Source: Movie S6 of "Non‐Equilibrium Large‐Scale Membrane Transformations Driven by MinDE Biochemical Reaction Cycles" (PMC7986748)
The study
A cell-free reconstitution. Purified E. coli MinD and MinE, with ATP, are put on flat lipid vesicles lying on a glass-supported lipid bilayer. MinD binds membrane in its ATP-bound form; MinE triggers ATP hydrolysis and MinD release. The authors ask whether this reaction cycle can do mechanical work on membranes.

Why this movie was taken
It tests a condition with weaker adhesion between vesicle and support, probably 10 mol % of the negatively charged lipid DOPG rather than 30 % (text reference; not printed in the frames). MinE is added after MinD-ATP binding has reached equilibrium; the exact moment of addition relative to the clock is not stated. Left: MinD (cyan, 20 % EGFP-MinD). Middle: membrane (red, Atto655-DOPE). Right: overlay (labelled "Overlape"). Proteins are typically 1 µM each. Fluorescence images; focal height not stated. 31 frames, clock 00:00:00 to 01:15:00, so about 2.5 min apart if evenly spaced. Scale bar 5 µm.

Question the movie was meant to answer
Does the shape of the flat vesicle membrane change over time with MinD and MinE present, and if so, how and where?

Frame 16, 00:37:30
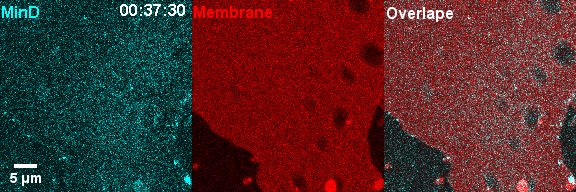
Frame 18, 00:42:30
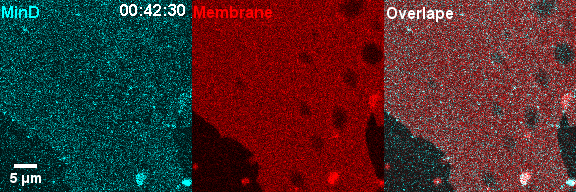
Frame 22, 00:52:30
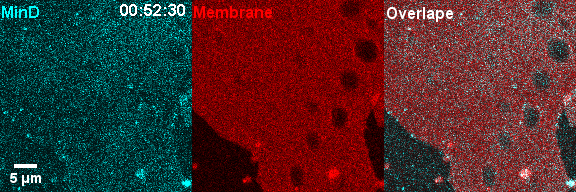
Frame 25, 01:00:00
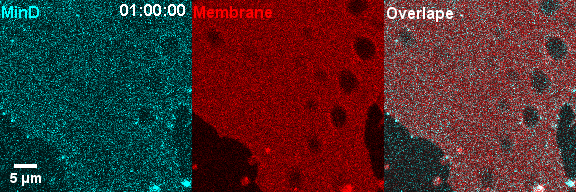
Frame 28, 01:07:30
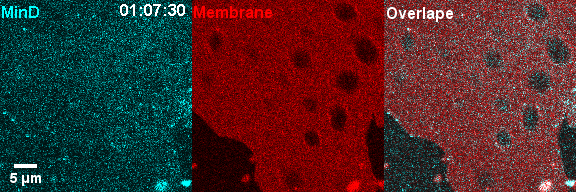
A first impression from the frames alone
The lasting patches form a single row with roughly regular spacing. By 00:52:30 about six patches lie along one gently bent line running beside the narrow gap, with neighbours separated by roughly 7 to 10 µm (read by eye against the scale bar). Random nucleation would not be expected to give a row this even, although six patches are few. The spacing may reflect a preferred wavelength of the adhered membrane, repulsion between pockets through tension or trapped fluid, or a hidden line such as the edge of an underlying or neighbouring vesicle. A Min pattern wavelength is another possibility, but it cannot be resolved here. The notes treat patches individually and do not explain this order.

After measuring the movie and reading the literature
Membrane buds keep apart; no true row
In one filmed membrane sheet, six of the twelve dark spots (buds the authors already describe) seen at 52 minutes form a loose zigzag 7–10 µm apart, but the others lie beside it or elsewhere, so it is not a single ordered row.

What this cannot settle comes first. There is one field and one vesicle; no other movie shows the condition (0 of 5). Pair correlation over many vesicles could not be run, so the cause of any order is untested.

A flat vesicle on a supported bilayer loses contact in round spots after MinE is added; the authors show that such spots are vertical buds (Fig. 4c; text). Do the lasting buds in Movie S6 form one even row?

The buds are real. The six largest dip by 0.41–0.62 of the sheet signal at 52.5 min, against noise of 0.03, with negligible drift. These six run from top to bottom with gaps of 6.8–10.3 µm, as the first reader estimated. But they are 6 of 12 buds at that time and 6 of 14 at 72.5 min. They zigzag, lie 6.5–23.4 µm from the gap rather than beside it, and have a clear neighbour 7 µm to the side. Evenness comes and goes: CV 0.29 at first detection, 0.09–0.24 later.

The buds are spaced more evenly than fully random points by nearest-neighbour CV (p = 0.001–0.03), though not by mean distance at three of four frames. A 5 µm exclusion distance matches the CV (p = 0.14–0.25), but I set that distance near the observed minimum; 3.5 µm is not enough at two of three frames (p = 0.036, 0.012). An even six-bud chain appears in at most 3.6 % of simulations, which exclusion alone does not explain; I chose that statistic after seeing the row. So independent placement is unlikely, exclusion is compatible, and a line-like influence remains possible. No edge is visible along the row in the membrane channel.

About ten early buds all began where MinD was at or above its 66th percentile at 5 min, and seven later ones at or below the 64th. This does not show that MinD chose the sites: onset correlates equally with left–right position, the partial correlation given position is about -0.3, and among early buds the order does not follow MinD (hand calculation).

The paper shows bud arrangements in Fig. 4, S8b and S10 without analysing spacing; by eye none of six stills is a single row. Rough readings give 4.9 µm (S10) and 9.4 µm (Fig. 4d), so a fixed wavelength has no support. The nearest paper is the source itself; what is left as new is the spacing measured in one field.

Seen: positions, spacing, off-row counts. Untested: exclusion mechanism, hidden line, any MinD role.

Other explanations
1. An ordering influence along a line that is real but invisible here (unmarked support defect, adhesion or tension contour), about 20 %. For: the chain is rare in simulations. Against: it is post hoc; membrane intensity across the row is flat, 119–126 grey, with no step in frames 1–5; patches E, F and g move 2–3 µm while drift is at most 0.2 px. 
2. MinD-rich zone sets where buds start, about 12 %. For: all of about ten early sites lie at the 66th percentile or above of frame-3 MinD and all seven later ones at the 64th or below; onset–MinD rank correlation -0.72. Against: see novel case; position alone does as well (-0.72), and the link is weak once position is removed. 
3. Preferred membrane wavelength, about 5 %. Against: CV 0.29 at first detection and 0.09–0.24 later; eye-read mean spacings in stills are 4.9 µm (S10, 11 buds, other lipid and Mg2+ condition) and 9.4 µm (Fig. 4d, 17 buds). 
4. Min pattern wavelength, about 2 %: aliased at 2.5 min sampling; the visible MinD domain is wider than the bud spacing. 
5. Imaging artefact, about 1 %: contradicted by dip depth, growth and stable registration.

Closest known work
PMC7986748 (source, opened, nearest): same buds, same condition, arrangement visible in stills. Left as new: only the spacing and off-row counts measured in this one field. 
PMC8706551 (opened, passages only): theory in which changed adhesion strength induces budding of an adhered vesicle; single vesicle, no bud spacing in the passages read. 
PMC9733850 (opened, passages only): compressed stacked lipid films wrinkle and delaminate in lines perpendicular to strain; multilayers on elastomer, no protein, ridges rather than round buds. 
PMC7659017 (abstract in search only, a check, not opened): simulated reaction–diffusion with membrane feedback on vesicles. 
PMC13217610 (listing only, a check, not opened): tubular networks from supported membranes. 
None of seven searches listed a paper on bud spacing or rows on MinDE flat vesicles; this covers titles and abstracts of open papers only.

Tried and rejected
Drift or tracking artefact (drift at most 0.2 px). Visible vesicle edge along the row (no step). Row following the narrow gap (6.5–23.4 µm). Steady regularisation with time (CV fluctuates). Poisson placement (rejected on CV, not on mean distance at three of four frames). Exclusion of 3.5 µm alone (insufficient at frames 25 and 30). MinD dose effect independent of position (partial correlation about -0.3, by hand). Automated measurement of published stills: only movie frames were on disk, so coordinates were read by eye.

